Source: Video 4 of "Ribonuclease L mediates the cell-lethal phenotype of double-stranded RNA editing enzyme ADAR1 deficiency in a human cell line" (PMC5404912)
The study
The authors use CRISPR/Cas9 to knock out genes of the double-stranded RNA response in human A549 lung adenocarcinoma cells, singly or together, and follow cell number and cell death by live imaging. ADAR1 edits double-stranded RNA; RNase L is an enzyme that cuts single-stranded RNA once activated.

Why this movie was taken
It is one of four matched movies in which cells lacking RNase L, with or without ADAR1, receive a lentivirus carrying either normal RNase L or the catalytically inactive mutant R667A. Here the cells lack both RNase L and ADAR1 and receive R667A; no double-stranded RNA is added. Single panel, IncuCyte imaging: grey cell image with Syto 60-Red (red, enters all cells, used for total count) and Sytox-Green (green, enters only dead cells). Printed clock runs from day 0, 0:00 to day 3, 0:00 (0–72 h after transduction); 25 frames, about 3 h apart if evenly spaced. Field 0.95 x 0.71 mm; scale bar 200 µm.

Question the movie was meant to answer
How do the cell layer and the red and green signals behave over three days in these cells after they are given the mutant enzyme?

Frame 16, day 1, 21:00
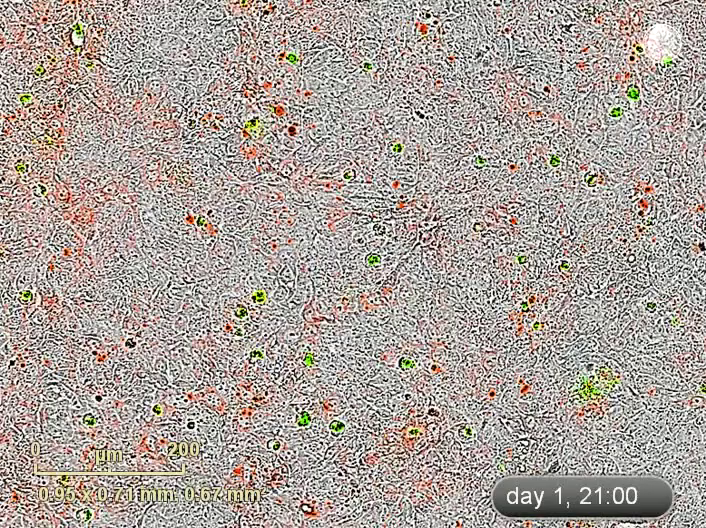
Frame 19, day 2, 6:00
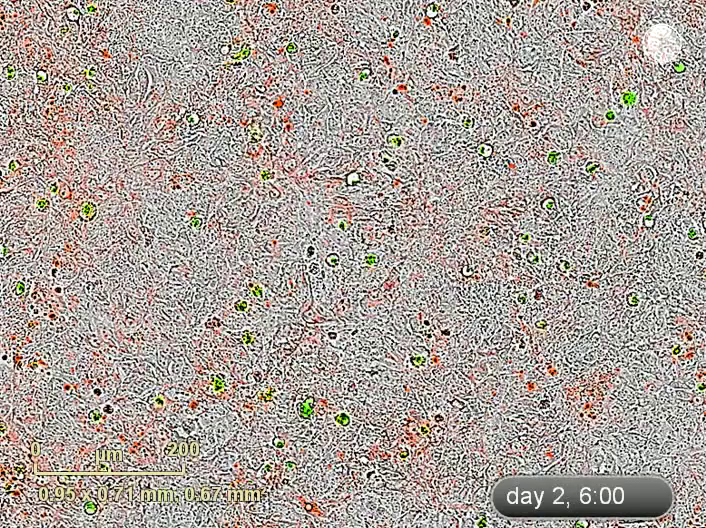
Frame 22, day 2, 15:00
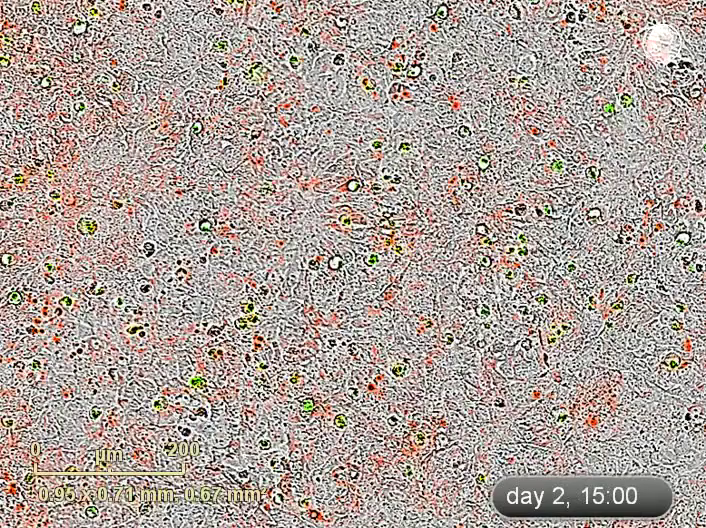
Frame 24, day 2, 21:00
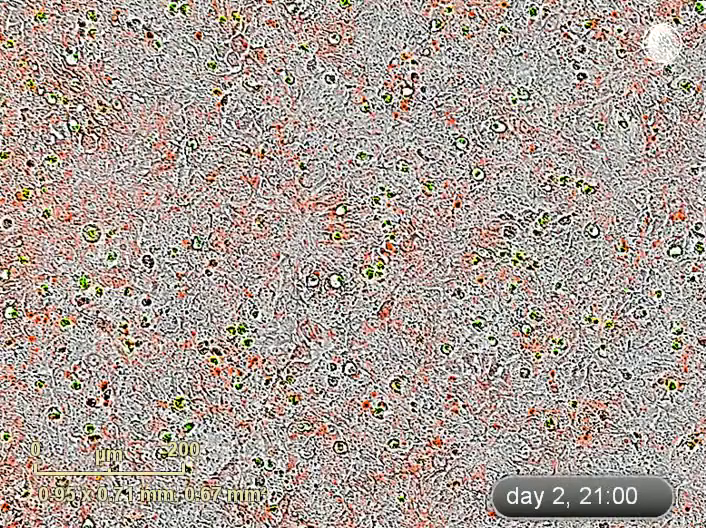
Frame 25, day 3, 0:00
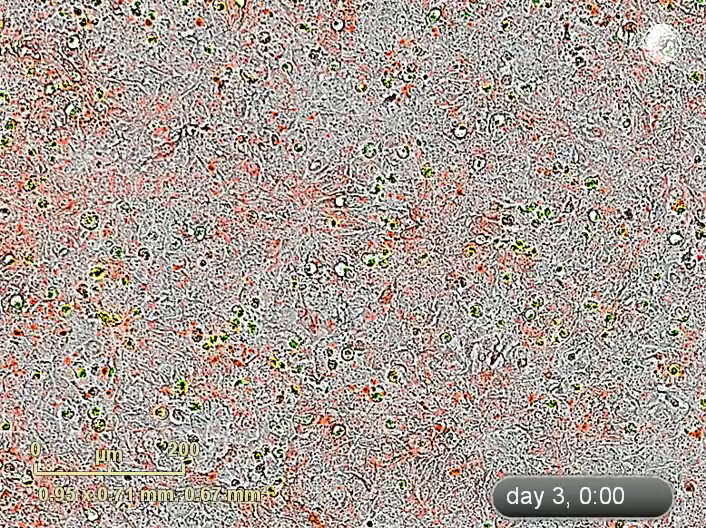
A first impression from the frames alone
The late deaths seem to occupy a growing territory instead of appearing evenly over the sheet. Seen in frames: fragments and compact bodies are already concentrated near one edge at frames 19 to 20, lie further inward at frame 21, and fill a broad band by frames 22 to 24, while nearby areas keep few bodies. The notes describe scattered single deaths and a general late rise. A regional, expanding pattern would instead suggest local coupling: crowding, nutrient depletion, signals from dying neighbours, or a clone of related cells reaching the same limit. It also argues that the jump at frame 22 is not only the slight focus change, which should affect a wider area.

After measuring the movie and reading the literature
Late deaths show no inward-moving front
In the last day of the movie 51 of 224 new dead bodies fall in the lower-left patch where about 32 would be expected, but within that patch they do not move inward from the edge, so the movie gives a late patchy excess and not a demonstrated spreading territory.

Tests that could not be run come first: medium change, caspase block, clone labels and neighbouring fields are beyond this movie, so every cause is untested. Live density late in the movie could not be counted. The claim needs two things: that the lower left is richer in deaths, and that the rich area spreads.

It is richer, late and modestly. Of 224 new dead bodies in frames 19-25, 51 fall in the zone where 31.6 are expected. Trying every window gives p=0.010, but 0.087 when fragments of one cell are joined and 0.10 for bodies that persist. The zone's share rises from 28 of 210 in frames 10-18 (p=0.013) and is uneven in time, with 16 new bodies at frame 22 (p=0.048). These speak for a patch that starts dying more after day 2, and I give that 28%. It did not begin denser: 239 nuclear spots against 239 expected. Bodies did not drift in: 0 entered, 2 left.

Spread is not shown. Standing bodies do fill inward strips, 11/5/5 to 15/16/11, which is what the reader saw. The change is not significant and the right edge does the same. New deaths are the proper test: among 51, time and distance from the edge are unrelated (rho=-0.08, 95% CI -0.37 to 0.21). This would catch a sharp front driving half the zone's deaths in 91% of trials, a blurred one in 73%, and one driving a quarter in only 24-34%. The space-time test is also negative, but it is weak for blurred fronts.

Technique adds to the impression. The image jumps 12 px at frame 21 and 9 px back at frame 22, a pair seen in all four movies, and contrast changes over the whole frame. I infer some misses at frame 21.

None of the three other movies shows a directional front in this period. Video 2 has a similar lower-left excess earlier, 65 of 283 against 39.9; Video 1 has one in persistent bodies only. Video 3, where the cells die in mass, does cluster in space and time.

Figure 4c plots the late fall in survival, mock wells included; the passages read give no positions. Known spreading death, by membrane contact or waves, is induced ferroptosis; neither is seen here.

Best reading: a general late rise with ordinary unevenness, 60%. A spreading territory is 8%. What stays is one unreplicated patch in one field.

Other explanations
1) A real local patch that starts dying more after about day 2, without a moving front (local conditions or a related clone): about 28%. For: 51 of 224, raw scan p=0.010, share rise p=0.013, steady at four dark thresholds in frames 22-25. Against: p 0.09-0.10 after joining or persistence filters. Higher starting density is not the cause: 239 spots seen, 239 expected. Clone and medium cannot be tested in the movie.
2) Front or neighbour-to-neighbour spread: about 8%. For: standing bodies 11/5/5 to 15/16/11 by strip (not significant), share rise. Against: new deaths show no inward trend. Not excluded: a front driving about a quarter of zone deaths (power 24-34%) or coupling over very short range, since detection merges bodies within 8 px.
3) Artefact of focus, jump or haze as the main cause: about 4%. For: jumps, mid-frequency contrast up from 25.8 to 27.7 and green area halved at frame 22. Against: bodies are individually visible.
4) Drift of bodies into the zone: under 1%. 0 tracked bodies entered and 2 left.

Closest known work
Nearest opened: PMC11947162 (passages). Ferroptosis passes to adjacent HeLa cells by membrane contact and dead cells cluster (Hopkins 0.67 vs 0.43 in control); fully confluent HeLa cells became insensitive. Same: asks whether deaths cluster by neighbour. Differs: induced death, other cell line; here no clustering of standing bodies is detected. PMC11639682 (passages): ferroptotic waves at about 5.5 µm/min, which would cross this 0.95 mm field in about 3 h; dense A549 cultures resisted. No such wave seen here. PMC5404912 (source, passages): same wells, no spatial analysis. PMC11472926 and PMC9499537 (abstracts only): clustered apoptosis in fly epidermis; ERK waves around apoptotic cells. Left as new: nothing established; only an unreplicated late patch in one field.

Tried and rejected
Unregistered first appearances: inflated by stage jumps (a check against 14). Phase correlation of grey texture: peaks of 0.02-0.11, unusable. A first window scan returned nothing and was rewritten. Knox as the main test: too weak for blurred fronts. Late live-cell density: not countable in the confluent, edge-sharpened sheet; only a day-0 proxy. The strip under the scale bar text is masked and untested. Many tests were run without correction, so single p values near 0.01-0.05 on either side are weak. Searches: checks.

